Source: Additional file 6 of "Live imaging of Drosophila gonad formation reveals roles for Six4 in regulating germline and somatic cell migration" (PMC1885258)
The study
The authors use time-lapse fluorescence microscopy of living Drosophila embryos to follow the cells that build the embryonic gonad, in wild type and mutants, and test what the transcription factor Six4 does. Somatic gonadal precursors (SGPs) arise on each side of the embryo as three clusters, in parasegments 10, 11 and 12.

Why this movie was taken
It films SGPs in an embryo homozygous for Six4-131, a hypomorphic (partial loss-of-function) allele. The embryo carries Six4-nls-eGFP, a nuclear GFP driven by a Six4 enhancer and used to label SGPs and male-specific SGPs; it is shown in grey. Germ cells are not labelled. Single panel. The caption describes each frame as a maximum projection of 26 deconvolved sections 1 µm apart, with stacks every 90 s; the paper's SGP movies used a 40× objective. Coloured arrows may mark SGP clusters. The embryo's sex, a clock and a scale bar are not given, and the green strip at the right edge is unexplained. Matched by file number and caption; the frames do not confirm it.

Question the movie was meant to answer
How do the labelled SGPs move and arrange themselves over time in this mutant?

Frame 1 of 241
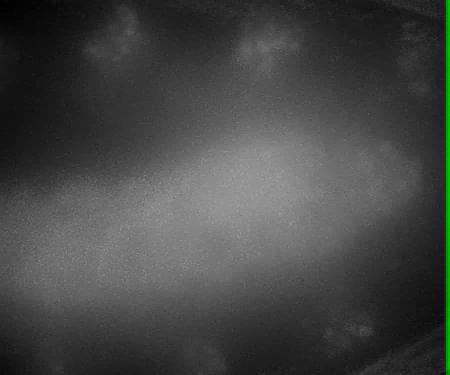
Somatic gonadal precursors (SGPs) are mesodermal cells that will form the somatic part of the embryonic gonad. On each side of a normal *Drosophila* embryo, they arise as clusters in parasegments 10, 11 and 12. These clusters join into one band while associating with germ cells, which are unlabelled here, and then compact with them into a round gonad. In males, a further group of male-specific SGPs joins at the posterior end. Six4 is known from other work to be needed for normal SGP development, so the partial-loss allele tests whether cells with reduced Six4 function can still move, join and compact. Because the reporter is nuclear, it shows where cells are but not their protrusions or contacts.

The embryo appears to be at an early stage, before any gonad has assembled. Faint, separate groups of reporter-positive cells lie at intervals along one side of the yolk, with weaker patches along the other, consistent with segmental mesoderm. These rows could be the two arms of an extended germ band or opposite flanks; one frame cannot decide. Some groups may be SGP clusters, but their wide spacing leaves their identity open, and no single frame can assign parasegments. The broad central haze lacks resolved nuclei and is probably yolk autofluorescence, which could hide weakly labelled cells. No continuous SGP band is visible.

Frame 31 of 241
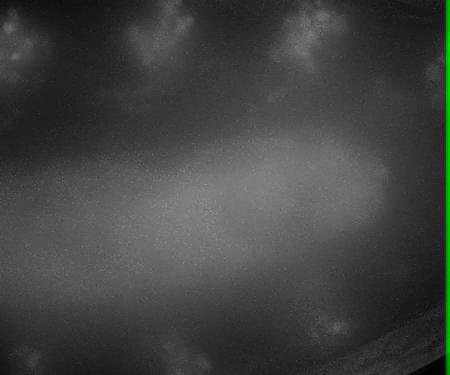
The mesoderm is being carried along as part of a whole-tissue movement, most likely germ-band retraction, rather than SGP clusters migrating toward each other. Over about 45 minutes at the stated interval, the row of reporter-positive groups along one side shifts together toward the end where the yolk mass terminates, faster in the last third, with spacing nearly unchanged. The yolk's end draws back the opposite way, and the weaker groups on the other side drift slightly with it. Embryo rolling could contribute. If this is retraction, the two rows are the upper and lower arms of the germ band rather than opposite flanks.

The main groups brighten, and some nuclei become more distinct, through reporter build-up or better focus. Faint spots also appear between this row and the yolk; the clearest keeps pace with its neighbouring group. These could be early SGPs, but their identity is unproven. No clusters have joined, so the mutant's assembly behaviour is still untested.

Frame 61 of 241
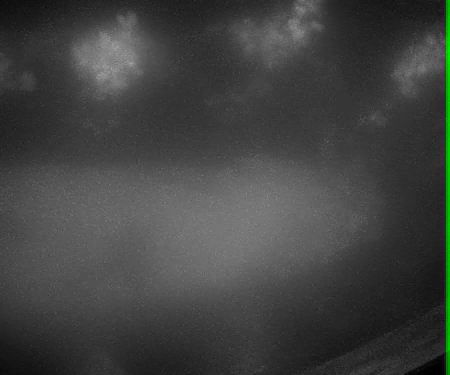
The germ band is probably still retracting, at an increasing pace, carrying the reporter-positive mesoderm with it. Over another 45 minutes or so, the brighter groups travel together past the end of the yolk, fastest in the last third. The leading one leaves the view while another enters behind. The weaker groups across the yolk move the opposite way as they fade. Tissue bending around the embryo's end would produce this counter-flow, whereas simple rolling would not, so I now favour reading the rows as two arms of the germ band.

The groups stay separate, with no clear convergence, so nothing yet indicates SGP clusters joining. The trailing group becomes a bright, dense mass, through reporter accumulation or because more of it enters view and focus. The faint spots on the yolk side keep pace with their neighbouring groups. Their repeated position suggests segmental, passively carried cells, but does not establish which are SGPs or reveal a Six4 defect.

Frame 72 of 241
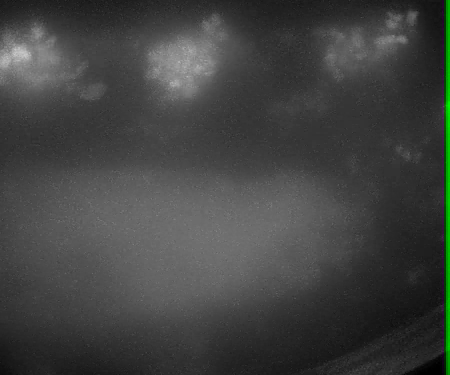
The germ band is still retracting at a steady pace, and its mesoderm is turning around the end of the yolk. Over about 16 minutes at the stated interval, the leading reporter-positive group curves around that end before leaving view. The small spot on its yolk side turns the same way but covers less distance, as expected for tissue on the inside of a bend. Beyond the bend, a faint patch emerges and heads back along the other side of the yolk, which strengthens the two-arm reading over embryo rolling.

The following groups advance together with similar spacing, so there is still no sign of clusters joining. Another bright group enters behind them, trailed by distinct nuclei and a small outlying patch that keeps pace. Sharper nuclei in several groups could reflect reporter build-up or movement into focus. The weak patches on the yolk side of two following groups persist and can still be followed; they cover roughly 65–85% of their neighbours' distance, so they probably lie in a separate, slower layer. One weak patch per group suggests a segmental inner population that could include SGPs, though nothing identifies them. Nothing yet shows a Six4 defect.

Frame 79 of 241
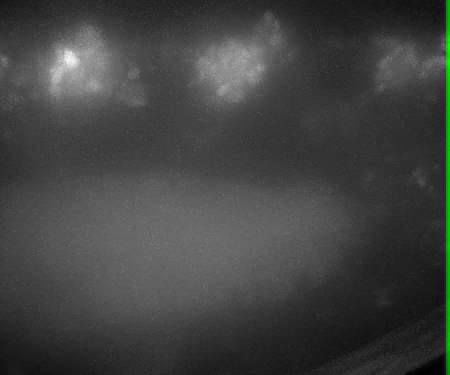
The germ band keeps retracting at a steady pace, carrying its reporter-positive mesoderm around the end of the yolk. Over roughly 10 minutes at the stated interval, the three main groups advance almost equally, and the distinct nuclei at the front of the leading group curve toward the other arm as they leave view. The small patch inside the bend covers about half that distance and turns toward the other arm, while the faint patch already past the bend runs back along the yolk. This graded flow fits one sheet bending better than separate clusters migrating.

The gaps between groups hold, so no clusters are joining. Within the rear group, the main mass now gains slightly on the faint outlying patch on its yolk side; probably the patch lies deeper, where tissue moves more slowly. The brightest nuclei there change arrangement, through rotation, focus or local cell movement. Fainter cells enter behind. SGP identity and any Six4 defect remain unresolved.

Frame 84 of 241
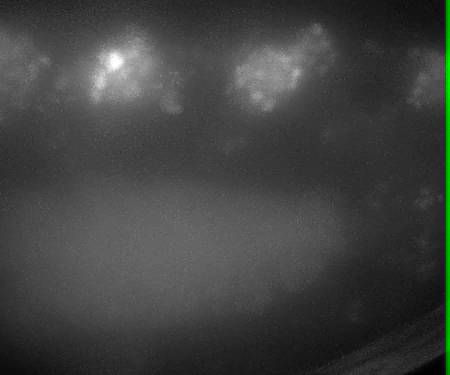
The germ band is still retracting, and its mesoderm now shears and tilts as it approaches the bend. Over about 7.5 minutes at the stated interval, the middle group's outer cells advance farther than those nearer the yolk, so the group leans forward. The groups also dip progressively toward the bend: the rear one barely, the leading one most. The small patch inside the bend now travels mainly toward the other arm, while the patch past it continues back along the yolk. This pattern fits a sheet turning a corner, with outer tissue taking the longer path.

The rear group gains slightly on the middle group's inner cells and on its own faint outlying patch. Tissue shear probably explains this better than clusters converging; wide gaps remain and nothing joins.

The faint patch on the middle group's yolk side sharpens and moves forward at nearly the pace of the group's inner cells, and another group with distinct nuclei enters behind. Neither can yet be identified as SGPs.

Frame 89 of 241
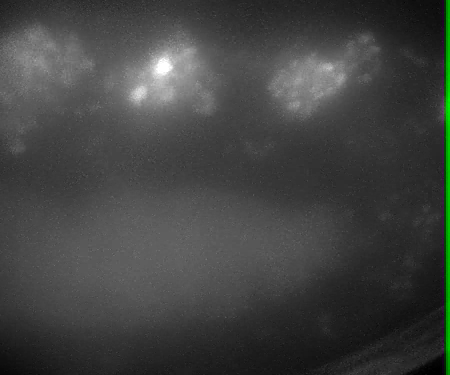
The germ band is still retracting at a steady pace, and the shear within its mesoderm increasingly reshapes the reporter-positive groups. Over about 7.5 minutes at the stated interval, the middle group's outer cells again outrun its inner ones, drawing it into a longer, more slanted shape. In the rear group, the main mass closes on its slower outlying patch until the two nearly abut. This is rearrangement within one group, or overlap of depths in projection. Gaps between neighbouring groups hold, so it is not SGP clusters joining.

Inside the bend, faint cells move mainly toward the other arm, while those beyond it continue back along the yolk.

An elongated bright feature in the rear group becomes a compact spot, probably through reorientation or focus; cell rounding or death cannot be excluded. The entering group brings a faint inner extension toward the yolk, resembling the weak patch beside the middle group. That repeat suggests a segmental, deeper population, but does not identify SGPs or a Six4 defect.

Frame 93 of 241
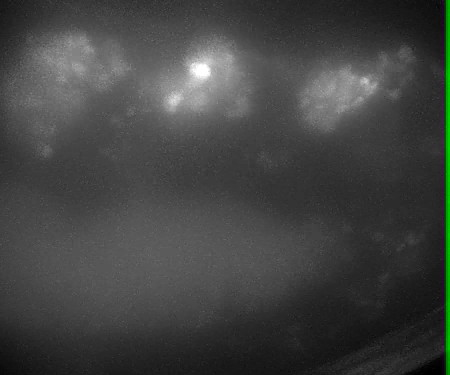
The germ band is still retracting, and its mesoderm moves in a clear speed gradient around the bend. Over about 6 minutes at the stated interval, the outermost nuclei of the middle group, now foremost in view, travel farthest and draw out into a loose leading tip. Its dense main mass covers about three-quarters of that distance, and the faint patch on its yolk side only about two-fifths, moving nearly as much toward the other arm as forward.

That faint patch now clearly falls behind its group as the bend begins to turn it; it probably lies in a deeper, slower layer on the inside of the corner. The rear group gains slightly on the middle group's main mass, but a wide gap remains, so shear explains this better than SGP clusters converging. Cells past the bend keep heading back along the other arm.

The compact bright spot in the rear group persists and moves with its neighbours without fragmenting, so it was not a momentary focus change, though its nature is unresolved. No Six4 defect can be inferred.

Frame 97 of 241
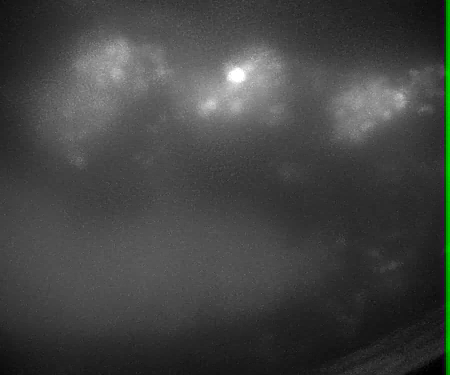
The germ band is still retracting at an even pace, and the mesoderm slows progressively as it turns the corner. Over about 6 minutes at the stated interval, the most recently entered group moves forward slightly farther than the rear group ahead of it, and the middle group nearest the bend moves forward least, because its cells now also veer toward the other arm. This slightly narrows the gaps, but the groups stay clearly apart, so flow compressing along the bend explains it better than SGP clusters joining.

The entering group now shows the same shear, its outer nuclei outrunning its yolk-side tail. The faint patch beside the middle group still lags, covering about two-thirds of its neighbour's forward distance. Cells past the bend keep heading back along the other arm.

The rear group's compact bright spot persists intact, which argues against fragmentation but leaves its nature open. A weaker lobe at that group's front dims, probably by leaving focus. No Six4 defect can be inferred.

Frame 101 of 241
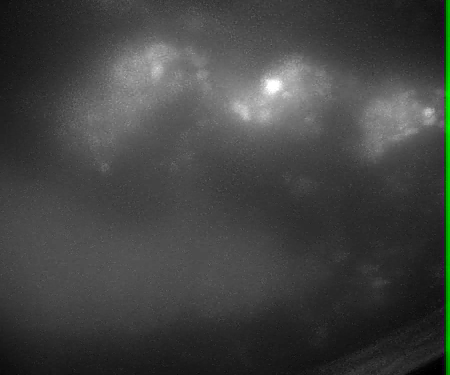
The germ band is still retracting at a steady pace, with its mesoderm entering the bend in graded order. Over about 6 minutes at the stated interval, the entering group travels almost straight ahead, the rear group starts to veer toward the other arm, and the middle group veers at about the same angle but moves forward least. The gaps narrow again, but each group remains distinct; flow bunching at the corner still explains this better than active SGP convergence.

Shear continues within groups. The rear group's compact bright spot outruns the nuclei behind it on the yolk side, and the entering group's outer cells outrun its inner tail, so the group leans farther forward. The faint patch between the rear and middle groups moves only about half as far, as expected for deeper or inner tissue.

A few nuclei become discernible at the rear group's front edge, probably as they enter focus, which accounts for part of that gap's narrowing. The bright spot still does not fragment. Six4's effect on SGP joining remains untested.

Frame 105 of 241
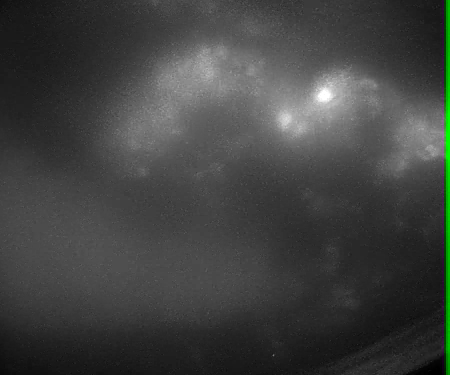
The germ band is still retracting at a steady pace, and its bending mesoderm is bunching up ahead of the corner. Over about 6 minutes at the stated interval, the entering group's outer cells and the rear group's compact bright spot advance almost equally. The middle group moves only about half to two-thirds as far forward, veering strongly toward the other arm as its leading nuclei leave view. The gap in front of the rear group therefore shrinks again, but a dim break remains. Differential flow still explains this better than SGP clusters joining.

The rear group's front nuclei now form a faint hooked edge curving toward the yolk, probably a mix of bending and movement into focus. Its trailing bright nuclei become a rounder spot, through reorientation or overlap in projection. Weak cells inside the bend move slowly, while those beyond it run back along the other arm as the yolk's end withdraws. Neither SGP identity nor a Six4 defect can yet be established.

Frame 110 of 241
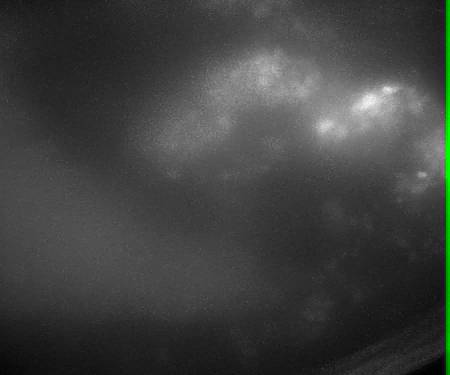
The germ band is still retracting at a steady pace, and its mesoderm keeps bunching as it enters the bend. Over about 7.5 minutes at the stated interval, the entering group's outer cells advance farthest, about a third more than the rear group's bright nuclei. Its yolk-side tail covers only about half its outer cells' distance, so it leans farther forward. The rear group now veers slightly toward the other arm, and the gaps on both sides of it narrow. A dim break still separates each pair, which again favours compression along the flow over SGP clusters joining.

The rear group's compact bright spot, intact until late in the interval, spreads into a dimmer, elongated mass, while elongated nuclei brighten along its front outer edge. This reversal of the earlier compaction favours overlapping nuclei reorienting or shifting in focus over a dying cell. A small bright spot also appears late in the middle group, of unknown nature. Beyond the bend, faint cells still run back along the yolk. No Six4 defect can yet be inferred.

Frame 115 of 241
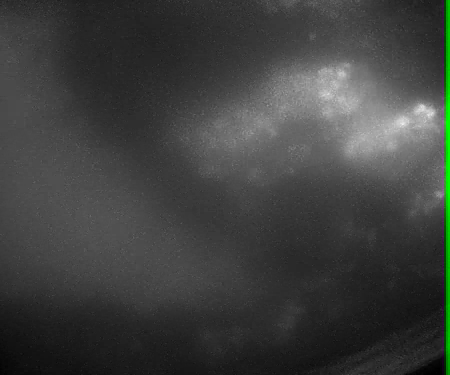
The germ band is still retracting, and the last part of it may now be coming into view. Over about 7.5 minutes at the stated interval, yolk haze spreads to the outer side behind the entering group and the unlabelled tissue trailing it. That would fit yolk being uncovered as the band's caudal end passes, though focus could contribute.

The entering group's outer cells advance almost twice as far as the rear group's bright nuclei. Its own front lobe lags and swings toward the yolk, so it bunches up and nearly abuts the rear group's trailing end. A dim break persists, so this is still compression at the bend rather than proven SGP joining.

The entering group's outer haze resolves into nuclei, and the rear group's elongated mass into rounded ones, probably through focus or rotation. A weak patch on the yolk side also shows grain-like nuclei and moves less than half as far as the outer cells. It may be a deeper population, but is not identifiable as SGPs. No Six4 defect is evident.

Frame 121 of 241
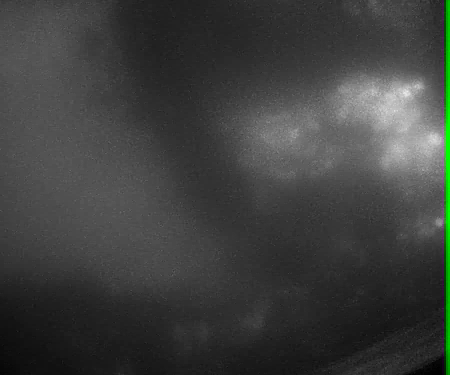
The germ band is still retracting, and differential flow has now pushed two reporter-positive groups up against each other at the bend. Over about 9 minutes at the stated interval, the entering group's bright outer nuclei advance roughly twice as far as the rear group. The rear group's foremost nuclei leave view, and the middle group's remaining cells move almost entirely toward the other arm. The dim break between entering and rear groups fills progressively until their signals are continuous. This could be true contact or overlap of depths, and passive bunching explains it without active SGP joining.

The entering group's pale tail lags its bright nuclei. With the grainy yolk-side patch, it now forms a rounded, weakly labelled field, set off by a notch from the bright mass. Yolk haze keeps advancing behind the dark, unlabelled tissue that follows, supporting passage of the band's caudal end. Faint cells past the bend still run back along the yolk. Neither SGP identity nor a Six4 defect is established.

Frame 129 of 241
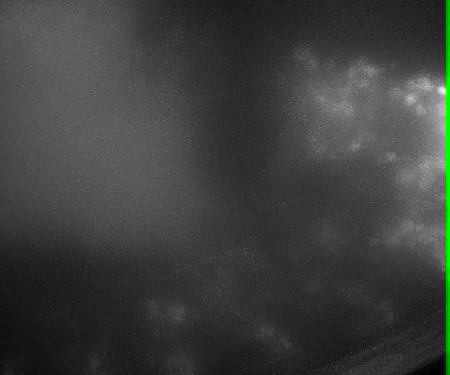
The germ band is still retracting, and its last reporter-positive mesoderm is now rounding the bend. Over about 12 minutes at the stated interval, the bright outer nuclei of the joined mass run forward and begin leaving view. Its inner part turns toward the other arm, and the patch deeper in the bend starts to edge back along the yolk. Yolk haze keeps advancing behind the dark, unlabelled tissue, again fitting passage of the caudal end.

The pale trailing field follows and shifts outward, with new nuclei appearing along its outer edge. Cells of the other arm run back while moving toward the yolk, and further weak patches appear beyond them. This shared sideways drift suggests a little embryo rolling on top of retraction.

Hazy groups resolve into separate round nuclei, probably through focus, and loosely border a dim centre. One very bright spot becomes two, either separating nuclei or a division. With the joined front leaving view, its contact cannot be followed; neither SGP identity nor a Six4 defect is established.

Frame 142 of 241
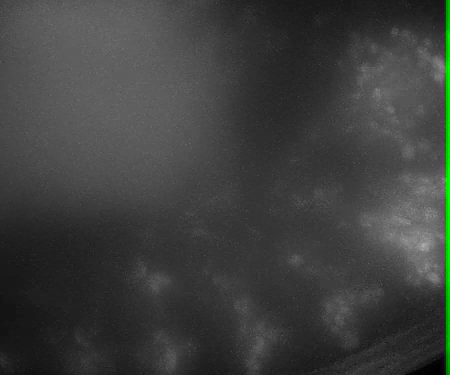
Germ-band retraction appears to be nearing its end, because the mesoderm slows in both arms. Over about 20 minutes at the stated interval, the caudal reporter-positive field still moves into the bend, but its bright outer nuclei fall to roughly half their initial speed. On the other arm, the patch nearest the bend runs back along the yolk early on, then nearly stops. The group farther along now moves mostly toward the yolk, and the yolk's near border recedes the same way, which supports the slight rolling suggested earlier.

That arm's groups become clearer as regularly spaced, transversely elongated patches, as expected for segmental mesoderm. A large labelled mass also emerges inside the bend, probably through arrival of tissue and better focus. Neighbouring groups do not merge into a band, so SGP joining is still not seen. In the wild-type male filmed with the same reporter, a continuous band of SGP nuclei already lies along this arm at a comparable point of retraction. Its absence here is the first sign that clusters with reduced Six4 fail to associate on time, though this compares one embryo with one.

In the caudal field, separate nuclei now outline a dim centre, possibly mesoderm around unlabelled terminal tissue such as hindgut. SGP identity remains unproven.

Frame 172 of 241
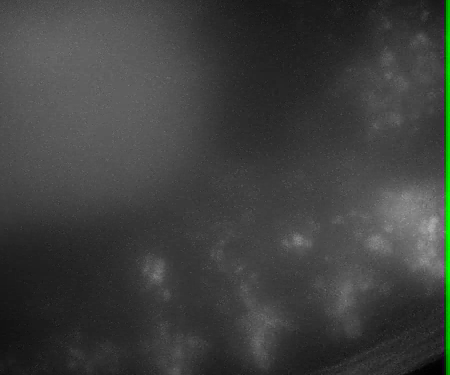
Germ-band retraction has essentially stopped, so the mesoderm now holds its place well enough to show movements of individual groups. Over about 45 minutes at the stated interval, the segmental groups on the far arm drift slightly along the yolk, then drift back together by the end. This reversal suggests whole-embryo movement or settling rather than cell migration.

With that flow gone, compact reporter-positive clusters stand out on the yolk side of the segmental groups. One far along the arm and another nearer the bend tighten or sharpen, with a faint string of cells between them. Followed backward, the far cluster and, less surely, the string come from weak patches carried around the inside of the bend, so they were separate before retraction ended. A third cluster becomes distinct beside the large labelled mass as its inner part turns hazy. Their roughly segmental spacing makes them plausible SGP clusters, but parasegments cannot be assigned.

The two nearest the bend keep nearly the same separation, so there is no joining yet. In the wild-type male, a dense, unbroken SGP band occupies this region once retraction ends. Sparse, separate clusters here therefore fit delayed or deficient association with reduced Six4, although embryos may vary.

The caudal field's dim centre fills with scattered nuclei, which weakens my earlier hindgut suggestion.

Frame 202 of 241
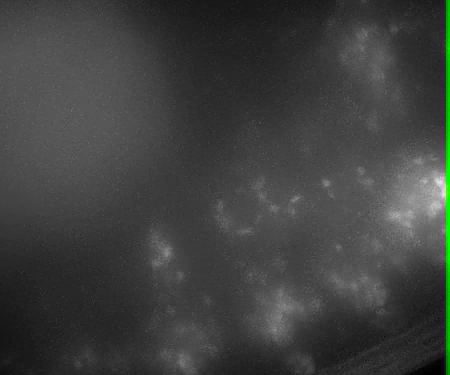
The candidate SGPs now rearrange locally rather than riding tissue flow. Over about 45 minutes, the compact cluster nearest the bend first elongates, then opens within roughly 15 minutes into separate nuclei. These spread more slowly into a loose chain reaching toward the large labelled mass. One nucleus briefly becomes bar-shaped and then rounds up, probably through squeezing between neighbours or turning edge-on.

The faint string on the chain's other side develops into an arc around a dim space. These cells might be wrapping unlabelled germ cells, but gut or other tissue could fill that space. The third cluster elongates and abuts the large mass, whose nuclei sharpen and brighten. The segmental groups drift only modestly, so shared movement cannot explain the dispersal.

This is the first hint of clusters linking, but the chain has gaps, the far cluster stays separate and nothing compacts into a gonad. Loosening could precede normal joining or reflect poor cohesion with reduced Six4; this movie alone cannot decide.

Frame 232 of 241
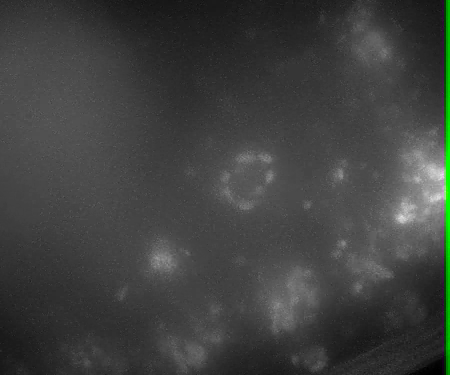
The candidate SGPs now appear to be compacting into a gonad. Over about 45 minutes, the open arc and the nearest chain nuclei draw into a ring within roughly the first 20 minutes. The ring then narrows and rounds more slowly, with about ten nuclei spaced around a dim centre. SGPs ensheathing unlabelled germ cells would produce this arrangement. In the companion movie of the same mutant, a few germ cells gather into a compact ball after retraction, although SGPs can also coalesce without germ cells (PMC3530444). A projected loop around gut remains possible, but closure from formerly loose nuclei favours a gonad. The ring also shifts toward the yolk, farther than the segmental groups.

The assembly is small and seems incomplete. The gonad in the wild-type male shows roughly three times as many nuclei, spread over its whole face. Here one nucleus at the ring's edge is left behind, and a few others form a small separate group, so the chain I read as linking toward the large mass has split. The far cluster stays apart but becomes rounder. In the large mass, a bright cluster sharpens; male-specific SGPs are possible, but sex and identity are unknown. Too few SGPs would fit reduced Six4 function. Stray cells alone would not show it, because in wild-type females some cells also reach the gonad and then move away.

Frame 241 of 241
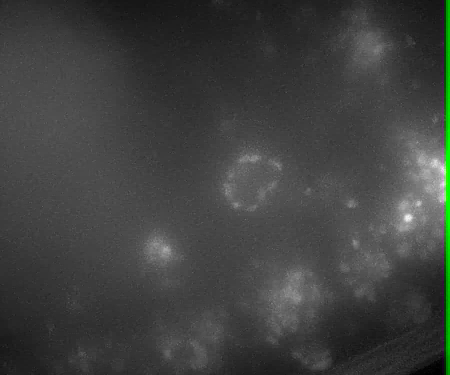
The candidate gonad holds together, and its compaction has paused. Over about 13 minutes the nuclei stay in a closed ring around the dim centre, while the ring widens by roughly 15% on the side facing the large mass; its nuclei look thinner but keep their brightness. SGPs flattening over unlabelled germ cells could cause this, as could a small focus change. The ring's persistence supports a stable gonad-like structure, though gut is not excluded. The wild-type male takes longer than this after retraction to finish compacting, so the pause need not be final.

The stray cells have not joined. The nucleus beside the ring stays outside and fades, and the small separate group dwindles to one clear nucleus that shifts toward the body-wall groups, away from the ring. The far cluster becomes rounder but remains apart. Incomplete recruitment would fit reduced Six4 function, but cells also leave the gonad in a wild-type female, so the strays are weaker evidence than the ring's small number of nuclei.

In the large mass, the bright cluster loosens late, leaving one compact, intense spot in the last few frames. A condensing, dying nucleus is possible; male-specific SGPs are known to die in females, but sex and identity are unknown here, and overlapping nuclei could look the same.

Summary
SGPs are mesodermal cells that normally join into a band, enclose germ cells and compact into a gonad. Times assume 90 s per frame. For about the first 3.5 h (frames 1–142), the reporter-positive mesoderm was mostly carried by what was probably germ-band retraction. Segmental groups rounded the end of the yolk, with outer cells outrunning inner ones, while tissue beyond the bend ran back along the other arm. Weak patches on the yolk side of these groups moved more slowly around the inside of the bend. Bunching pushed two bright groups together near frame 121 (3 h). Flow had essentially stopped by frame 172 (4.3 h), leaving compact candidate SGP clusters on the yolk side of the segmental groups; the far one, and probably the string beside it, trace back to the weak inner patches. By frame 202 (5 h), one cluster had loosened into a chain and neighbouring cells formed an arc. These closed into a ring of about ten nuclei by frame 232 (5.8 h), which persisted to frame 241 (6 h) while a few nuclei stayed outside. Nuclear GFP cannot show protrusions or contacts, and germ cells were unlabelled.

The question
The movie answers this partly. Candidate SGPs first move passively with the tissue (frames 1–142), then stand out as separate clusters (172), loosen and spread (202), and close into a ring (232–241). A far cluster never joins before the movie ends. In the wild-type male filmed with the same reporter, a dense, continuous SGP band forms during retraction and later compacts into a gonad with roughly three times as many visible nuclei. No such band forms here. Cells in this mutant can therefore still rearrange and gather, but late and in small numbers, which fits reduced Six4 function. One embryo of each genotype cannot establish this, the mutant's sex is unknown, parasegments cannot be assigned, and the ring may not be a gonad.

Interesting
1. The final ring's centre lacks labelled nuclei, whereas nuclei cover the whole face of the wild-type gonad in the same kind of projection. Too few SGPs around germ cells could explain this; a companion movie of this mutant shows a few germ cells forming a compact ball. A belt of cells, or a tube such as gut seen end-on, remains possible. Confidence is low to moderate. Vasa and Traffic jam staining, with optical sections, would test this.

2. A few nuclei separate from the ring as it closes, and one later moves away. They could be poorly adhesive SGPs or another cell type. They need not reflect the mutation, because in a wild-type female some cells that reach the gonad from parasegment 13 also move rapidly away. Separation is fairly certain; its cause is not. Lineage tracing in wild type and Six4-131, with a membrane marker and Six4 rescue, would separate these.

3. An intense, compact spot remains in the large mass as its bright cluster loosens (about frames 239–241). It could be a dying nucleus, possibly a male-specific SGP in a female, or overlapping nuclei. Confidence is low. Cleaved-caspase staining in sexed embryos, with Abd-B and Sox100B labelling, would test this.

